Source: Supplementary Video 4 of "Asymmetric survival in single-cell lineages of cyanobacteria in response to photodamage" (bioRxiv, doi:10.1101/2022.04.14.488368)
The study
The authors grow the cyanobacterium Synechococcus sp. PCC 7002 as a single layer on an agarose pad, give a pulse of UV-A light to cause photodamage, and follow single cells and their descendants by time-lapse microscopy. Wild type and a Δcpc mutant, which lacks the phycobilisome rods, are mixed on the same pad.

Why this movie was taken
It shows the segmentation and tracking applied to the intermediate UV-A condition (395 nm, about 6.9 mW, 2 s). One brightfield panel, 100x objective, 37 °C, under red growth light. Green outlines mark each detected cell; yellow numbers are the tracking IDs. An ID is kept until the cell divides, then the daughters get new IDs. No fluorescence is shown, and strains are not labelled. Images were taken every 30 min, for about 10 h before the pulse and up to 22 h after; the pulse should fall near frame 19 or 20 if no frames were dropped. No clock or scale bar.

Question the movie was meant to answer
Can individual cells be outlined and followed through divisions, and how does each cell grow and divide before and after the UV-A pulse?

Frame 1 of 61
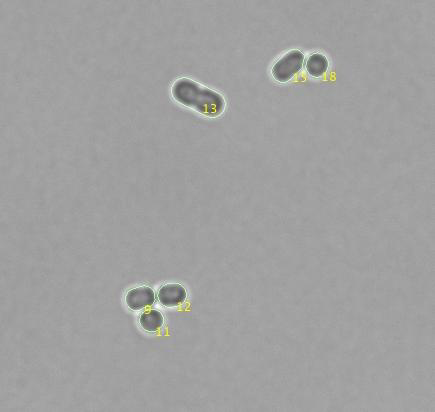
Synechococcus sp. PCC 7002 is a unicellular, rod-shaped cyanobacterium that pays for growth with photosynthesis. Thylakoid membranes carry the two photosystems, and phycobilisomes feed them light energy: an allophycocyanin core holds phycocyanin rods, which Δcpc cells lack, so the mutant should harvest the red growth light less effectively. The photosystems supply ATP and reductant for carbon fixation; the cell lengthens, then an FtsZ ring guides constriction at midcell and splits it in two. In other work, UV damages photosystem II, with light absorbed by the manganese of the oxygen-evolving complex proposed as the first step [PMC4642293], and repair replaces the damaged D1 protein [PMC7076361]. The coming pulse therefore tests whether growth and division survive that damage, and whether relatives fare alike.

The pulse is still about 9.5 h away, so these six cells are the undamaged founders. They are at different cell-cycle stages: cell 13 is almost twice as long as cell 9 and pinched at its middle, so it is well into division but still counted as one cell. Cell 15 is a moderately long rod without a clear waist, while 9 and 12 are short. Cells 11 and 18 look nearly round, probably because they are newly born or tilted on end. The touching groups, 15 with 18 and 9 with 11 and 12, may be recent sisters, but no division has been seen yet. Brightfield cannot tell the strains apart, but the paper's fluorescence movie of this same field can: only 13 among these six carries a clear phycobilisome signal, so 13 is wild type and the other five are probably Δcpc.

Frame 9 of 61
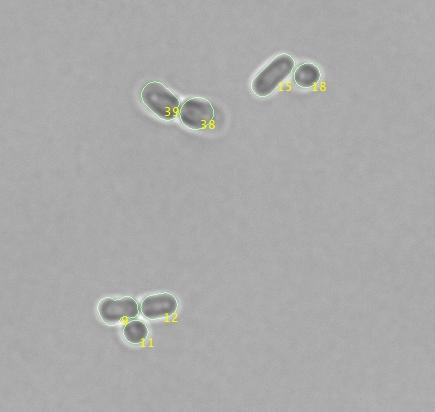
The founders are growing and dividing in the roughly 4 h since the start, still before the pulse, which sets the undamaged baseline. Cell 13, the wild type, completed cytokinesis first, splitting within about 1.5 h into 38 and 39, still joined end to end. Their lineage is the fastest: 39 lengthens by about 40% within 2.5 h, whereas 15 takes the whole interval to gain nearly as much, and 9 and 12 gain a little over a quarter. This is what a Δcpc antenna defect would predict, although one wild-type lineage cannot exclude differences in cell-cycle stage or individual physiology. Cell 9's outline pinches for a frame or two, most obviously on its side away from 11, but its dark body does not narrow with it, so septal ingrowth is not shown.

Cell 38 is not shrinking: its outer pole blurs out of the focal plane, probably as it tilts, so its outline misses that end and underestimates its size.

Cells 11 and 18 stay nearly round while their neighbours elongate; 18 only begins to look slightly oval by the end. That weakens the newborn reading from frame 1 and favours rods standing on end, lengthening unseen along the viewing axis, although slow growth remains possible.

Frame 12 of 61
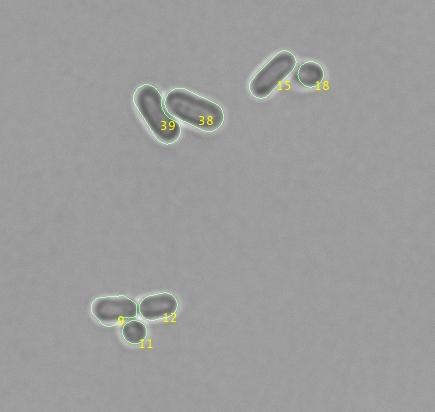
Sisters 38 and 39 break out of their end-to-end alignment and settle flat, still before the pulse. Both stay tilted for the first half hour, then swing within one 30 min interval, so that 38's inner pole lies against 39's flank and both come into focus along their length. The swing is probably mechanical: elongation pushed the sisters against each other until their polar contact slipped. Most of their sudden apparent lengthening is therefore reorientation, but once flat both gain about 8% in the next half hour. The Δcpc cells are slower: 15 needs about 1.5 h for a similar gain, and 12 gains about 5% in that time, which strengthens the contrast with this wild-type pair.

Cell 9 elongates by about 10% without forming a waist. Cell 18 has started to change: it becomes oval, gaining about a fifth in apparent length, with a blurred end emerging toward 15 that its outline misses. It is probably a rod beginning to tip over, as 38's tilt showed can happen. Cell 11 remains round. No cell divides.

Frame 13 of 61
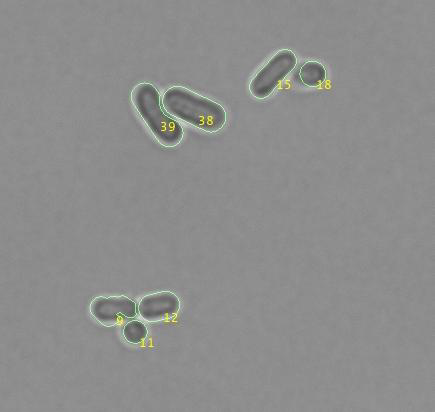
Sisters 38 and 39 keep elongating in step, each adding another 8–9% in 30 min about three hours before the pulse. The rate matches the previous half hour, and both now lie flat, so this is growth rather than reorientation. If sustained, it would double their length in roughly 4 h. Both poles of each cell move outward around a nearly stationary middle, as expected if new wall is inserted along the sides, although brightfield cannot locate the insertion. Neither has a clear midcell waist. Cell 39 is indented where 38's pole abuts it, probably by contact.

Cell 15 gains only about 3% and cells 9 and 12 about 2–3%, so the growth difference between the wild-type pair and these Δcpc cells persists. Cell 12's outline enlarges in width as well, exaggerating its gain. Cell 9's new sharp notch beside 11 is an outlining error, since its body keeps the same width. Cell 18 lengthens a little further, its dim inner end still lying outside a round outline, which fits slow tipping. Cell 11 stays round. No cell divides.

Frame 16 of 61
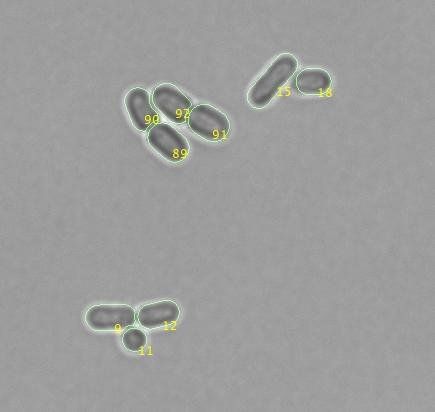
Sisters 38 and 39 finish dividing within the same 30 min interval, about 2 h before the pulse. Waists become recognisable only by about half an hour before separation, so visible constriction is brief compared with elongation. Presumably the FtsZ ring directs septal wall growth that closes each waist. Cell 39 yields 89 and 90, and 38 yields 91 and 92. Their near-synchrony, roughly 6 h after their own birth, points to matched growth and inherited physiology, though one pair cannot prove it. The daughters already lie at angles to each other, probably pivoting as the new poles separate and neighbours push.

Cell 18 is now clearly a short rod. Its body has lengthened by a steady 6–7% per half hour, so the sudden change of its outline at frame 14 only catches up with a gradual process. It is probably tipping flat while it grows, which supports the on-end explanation; 11 stays round.

The Δcpc cells grow alike: 15 lengthens by about 10%, 9 by about 8% and 12 by about 7% in 1.5 h. That is roughly a third of the wild-type rate. Cell 9 shows no constriction.

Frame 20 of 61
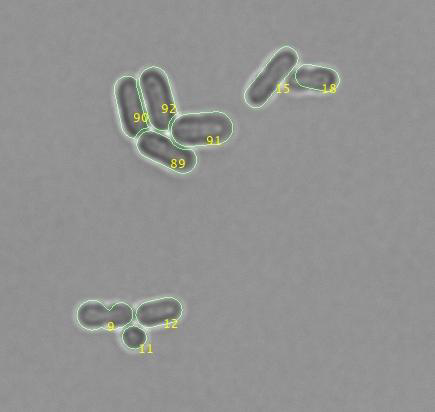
The four wild-type granddaughters of cell 13 keep growing together, each lengthening by about a third to two-fifths in 2 h. That roughly matches their mothers' 8–9% per half hour, so matched growth persists into a second generation. As they elongate in contact, 92 swings alongside 90 and 91 turns away from it, its inner pole pressing into 89's flank. Growth and contact forces probably drive this folding.

Cell 9, which grows by about 15%, narrows at its middle in the last hour and has a sharp waist by frame 20, deeper on the side away from 11. This is probably real septal ingrowth. Cells 15 and 18 also gain shallow waists by frame 19, so all three had probably begun to septate before the pulse. Cell 18's dark inner end beside 15 is part of the same rod, missed by its outline. Cells 15 and 12 each gain about 10%; 11 stays round.

The pulse very probably falls just before frame 20: in the fluorescence movie of this field the chlorophyll signal rises in nearly all cells and the phycobilisome signal rises in all of them between frames 19 and 20. Length still rises normally across that half hour, as expected if the cells had only just been exposed. Cell 9's septation cannot be read as a UV response.

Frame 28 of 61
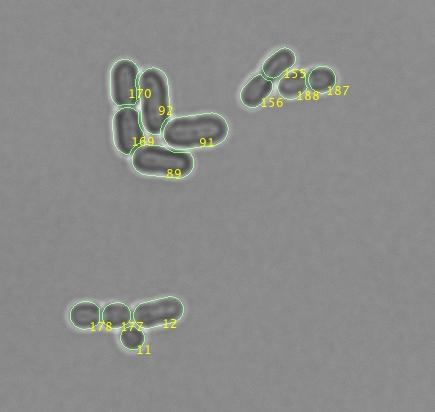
Growth halts in both strains as soon as the pulse has passed: over the first hour the four wild-type cells gain 1% or less and the Δcpc cells about 1–3%. A stop this simultaneous in unrelated cells is best explained by photodamage. Recovery then separates relatives. Cell 90 resumes by frame 23, lengthens by about a third and divides by frame 26 into 169 and 170, which keep growing. Cells 89, 91 and 92 never restart. Sisters 89 and 90 are both wild type and share a mother, so strain cannot explain their split. Unequal damage or D1 repair is plausible: weakened photosystem II would limit the ATP and reductant needed for growth. As 90's line elongates, it probably levers 89 around.

Division outlasts growth. Cell 15 splits by frame 24 with almost no net lengthening, and its daughters barely elongate. Cell 9 splits by frame 27, at least 3 h after its waist appeared, confirming real septation, though much slower than in 38 and 39. Cell 18's outline now takes in its whole body, which constricts into 187 and 188. Cell 12 gains about 8% in 4 h, well below its rate before the pulse; 11 stays round.

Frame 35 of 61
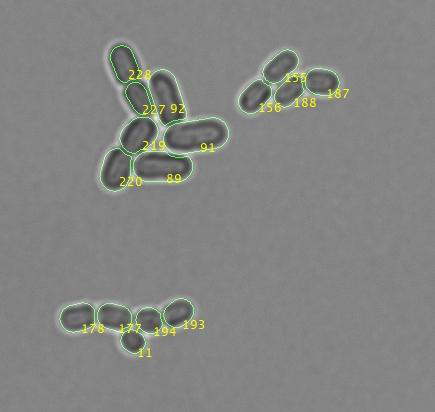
Cell 92 probably dies about 7 h after the pulse, while 90's descendants regain full growth. After hours of arrest 92 lengthens by about 7%, then shrinks by about a sixth in one 30 min interval, by frame 34, becoming darker and more compact. Its neighbours do not change, and it stays short. In the fluorescence movie its chlorophyll signal climbs to a peak at frame 33 and falls at once afterwards. Arrested cells in the high-dose movie shrink in the same abrupt way hours after exposure. Loss of turgor through a failing envelope is the likeliest cause, though nothing here reports membrane integrity. Cells 89 and 91 gain no length and form no waist but remain intact.

Cells 169 and 170 each lengthen by nearly half in 2.5 h, close to the lineage's rate before the pulse. They then divide one interval apart, 169 into 219 and 220 and 170 into 227 and 228, so synchrony persists in this branch. Presumably their photosynthesis again meets the cost of new wall and protein.

The Δcpc lineages are not shut down. Cell 12 divides by frame 30 and 9's daughters gain almost 20%, but 15's daughters do not lengthen. Cell 187 turns from round to rod-shaped; 11 stays round.

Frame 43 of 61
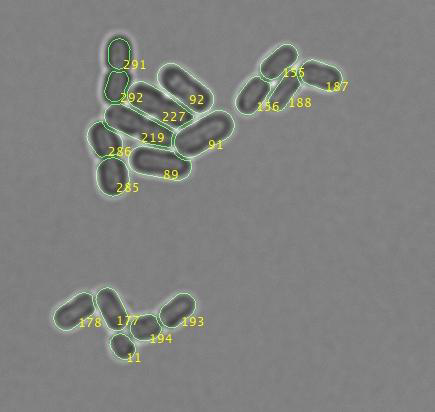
Cell 90's descendants complete another fast cycle about 12 h after the pulse. The four nearly double in length in 4 h, then 220 divides by frame 42 and 228 by frame 43. Their sisters 219 and 227 are just as long but undivided, so synchrony is loosening at septation more than at elongation. Meanwhile 219 and 227 pivot from an end-to-end chain into parallel rods, probably because their growing poles meet 91 and 92.

Close relatives 89 and 91 gain 5% at most and stay intact, so their arrest has now lasted nearly 12 h. It is not a static state: in the fluorescence movie 91's chlorophyll and phycobilisome signals climb through the second half of this interval. That may mean absorbed light is reaching photochemistry less well. Cell 92 remains about a sixth shorter than before its collapse and its chlorophyll signal keeps fading, so it is probably dead; its pinched outline at frames 40–42 is a segmentation error, not division.

Among the Δcpc lineages, 177, 178, 187, 188 and 193 lengthen by roughly 25–40%, but 155 and 156 by about 10–15% or less. From about frame 41 cell 156 gains a bright chlorophyll spot in the fluorescence movie, the structure the authors call a photoendosome. Cell 11 becomes slightly oval. None of these divides.

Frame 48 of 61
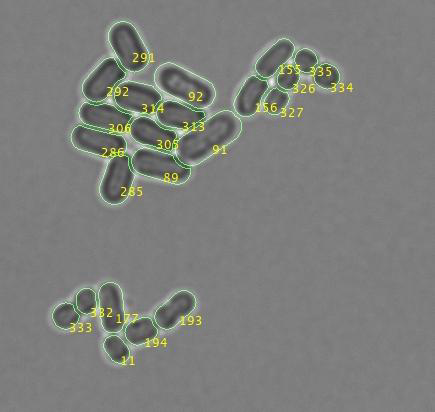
Cell 91 ends its long arrest by swelling rather than by recovering, about 12–14 h after the pulse. It gains roughly 10–15% in length and forms a shallow waist, but in the fluorescence movie its chlorophyll signal flares to the brightest in the field at frame 48. Cell 92 brightened and lengthened in the same way just before it collapsed, whereas 90's growing descendants keep a steady signal. The lengthening is therefore probably a sign of failing physiology, although renewed wall growth cannot be excluded. Cell 89 stays arrested, and 92 keeps losing chlorophyll signal without changing length.

In 90's branch, 219 divides by frame 44 and 227 by 45, so all four cousins divide within about 1.5 h: synchrony has loosened only slightly. Their daughters keep growing; 285 and 286 gain roughly 35–45% in 2.5 h, near the pre-pulse rate, and swing apart as the cluster crowds.

Δcpc lineages also divide: 188 by frame 47, then its sister 187 and, elsewhere, 178 by 48. They separate at about three-fifths the length of 220, leaving short, round daughters. In many bacteria slower growth goes with smaller division size, and the missing phycocyanin rods probably contribute here. Cell 193 develops a waist, probably early septation; 155 and 156 gain about 10%.

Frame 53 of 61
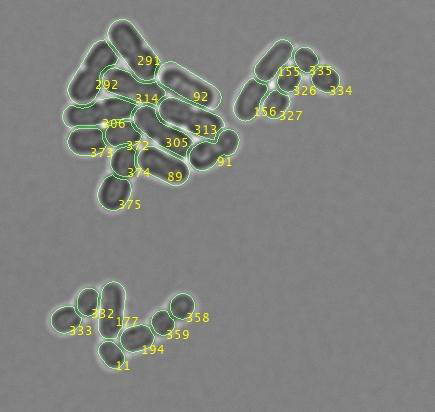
Cells 91 and 89 both collapse, so all three arrested wild-type relatives have now failed. Cell 91 goes first: within one 30 min interval, by frame 49, it shrinks by about a sixth in length and narrows, then stays crumpled, with unequal lobes and a patchy interior, and never separates. Cell 89 lengthens by about 5% by frame 51, then loses nearly a fifth of its length by frame 53. In the fluorescence movie each cell's chlorophyll signal peaks just before it shrinks and drops afterwards, while phycobilisome signal stays high. Loss of envelope integrity and turgor is the likeliest cause. With 92 the collapses fall at about 7, 15 and 17 h after one shared pulse, so death is delayed and its timing is individual. Cell 92's dark body also pulls in from its outline.

Sister 90's progeny thrive. Cells 285 and 286 divide together by frame 53, about 5.5 h after birth. Slightly younger 291, 292, 306 and 313 now have waists, so division roughly follows birth order. Cell 305 bends as it grows between neighbours.

Among Δcpc cells, 193's waist was real septation: it splits by frame 51 into short, round 358 and 359. Cell 177 gains about 10%; 155 gains little and 156 has stopped.

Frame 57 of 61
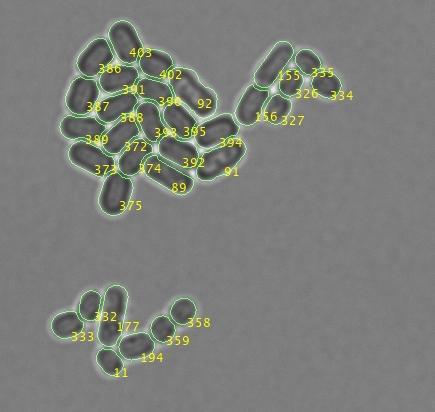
Cell 90's branch finishes another round of division while its collapsed relatives bleach, about 17–19 h after the pulse. Five of its remaining cells split by frame 54 and 291 by frame 55, so the whole generation of eight divides within about 1.5 h, making 16 descendants of 90. Cell 291 is older than 313 and 314 but divides after them, so birth order predicts timing only loosely. The daughters keep their fast growth: 373 and 375 lengthen by roughly 20–30% in 2 h, and crowding turns them into a compact patch that reaches 156.

Cell 89 stays as short as it became in its collapse and narrows slightly further; the abrupt tightening of its outline at frame 57 exaggerates this. Cell 92 is crumpled inside a tighter outline. Cell 91's outline fills out again, but its patchy interior argues against recovery. The fluorescence movie agrees: chlorophyll signal in all three drops below that of 90's progeny, while their phycobilisome signal stays bright, as if the antenna pigments outlast the photosystems or no longer pass energy to them.

In the Δcpc lineages, 155 and 177 gain under 10%, 156 does not grow, and none divides.

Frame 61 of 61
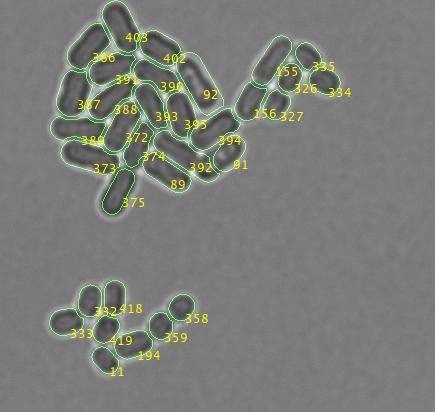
About 19–21 h after the pulse, cell 90's 16 descendants are in mid-cycle: most lengthen by roughly 15–30% in 2 h, with no division. Presumably their photosynthesis still meets the cost of growth. They wedge apart as they extend, and 374 is squeezed between its neighbours. Cell 375's sudden narrowing in the last half hour is probably outlining, since its kin show nothing similar.

Cell 91 has not divided or halved: 392's outline has probably captured its dark pole, exaggerating 392's growth. Cell 91 stays patchy, and 92's body remains shrunken inside a loose outline, as expected after lost integrity. Cell 89's looser outline does not mean recovery: its body stays as short as after its collapse, and in the fluorescence movie its chlorophyll signal fades well below that of its growing relatives by the end.

Cell 177 divides by frame 59 into 418 and shorter 419, about 16 h after birth and 5.5 h after its sister 178, against roughly 5.5 h per cycle in 90's branch. Other Δcpc cells gain 10% at most, and 156 shrinks slightly. The mutant already grew slowly before the pulse, but 177's 2–2.5% per half hour is a little below the 2.5–3.5% of its founders then, so inherent slowness and lingering photodamage probably both contribute.

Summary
Synechococcus sp. PCC 7002 cells fund elongation and division through photosynthesis, so photodamage should show up as slowed growth. Six founders started the movie. The paper's fluorescence movie of this same field identifies 13 as wild type and the other five as probably Δcpc. Cell 13's lineage grew fastest: 38 and 39 gained 8–9% in length per half hour and divided together at about 7.5 h (frame 16). The Δcpc founders gained about 2.5–3.5% per half hour; round 11 probably stood on end.

The pulse very probably fell just before frame 20 (about 9.5 h), when fluorescence jumped across the field. Growth in both strains then nearly stopped for about an hour. Wild-type cell 90 resumed by frame 23 and divided by frame 26; its progeny cycled roughly every 4–5.5 h, reaching 16 cells by frame 55. Its relatives 89, 91 and 92 never resumed steady growth. Each slightly lengthened, shrank abruptly and then faded in chlorophyll: 92 by frame 34, 91 by frame 49, 89 by frame 53. All three probably lost envelope integrity. The Δcpc lineages mostly divided at least once after the pulse, into short cells; 11 never divided. Unequal photosystem II damage or repair is a plausible cause, but nothing here measures it.

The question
Largely yes. Most cells can be outlined and followed through divisions, giving a continuous pedigree from 13 to the 16 descendants of 90 (frames 1, 13, 16, 28, 48, 61). Outlines fail when cells tilt, touch or collapse: 9's false notch (frame 13), 89's loosening and tightening after collapse (frames 53, 57, 61), and 392 apparently taking in part of 91 (frame 61). Lengths there need checking.

Growth before the pulse was steady but faster in the wild-type lineage. Afterwards fates ranged from fast cycling through slow division to arrest and delayed collapse (frames 28, 35, 49, 53, 61). The shared pause right after frame 20 ties the slowdown to the pulse, and the paper's other doses bracket it: wild-type and Δcpc colonies keep growing after the low dose, and all cells shown stop after the high dose. One wild-type founder and five mutants in this view are too few to say what the phycobilisome rods do for survival.

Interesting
Sisters 89 and 90 had opposite fates although both are wild type, grew alike before the pulse and paused together. Damage, repair capacity or inherited photosystems may be partitioned unequally. The split is certain, its cause is not. Single-cell photosystem II fluorescence (Fv/Fm) across many sister pairs, with mock-exposed controls, would test this.

Death followed a common order but not a common clock. Cells 92, 91 and 89 each brightened in chlorophyll, slightly lengthened, collapsed within 30 min and then bleached, at about 7, 15 and 17 h after one shared pulse. Arrested cells in the high-dose movie collapse one by one too. Killing may come from what arrested cells do later, such as absorbing light they cannot use, rather than from the pulse directly. I am confident of the order and unsure of the mechanism. Keeping pulsed cells in darkness or dim light, with a membrane-integrity dye, would test whether growth light drives the collapse.

Division timing was tight in 90's branch (eight cells within about 1.5 h) but loose among Δcpc cells: 177 divided about 5.5 h after its sister 178. Most Δcpc cells dividing late after the pulse did so at about three-fifths of the wild-type length, and shorter than founders such as 15. Growth rate may set both size and synchrony, or the missing rods may act otherwise. I am moderately sure of the pattern, given few families and some tilt. Varying growth-light intensity in each strain without a pulse would separate them.

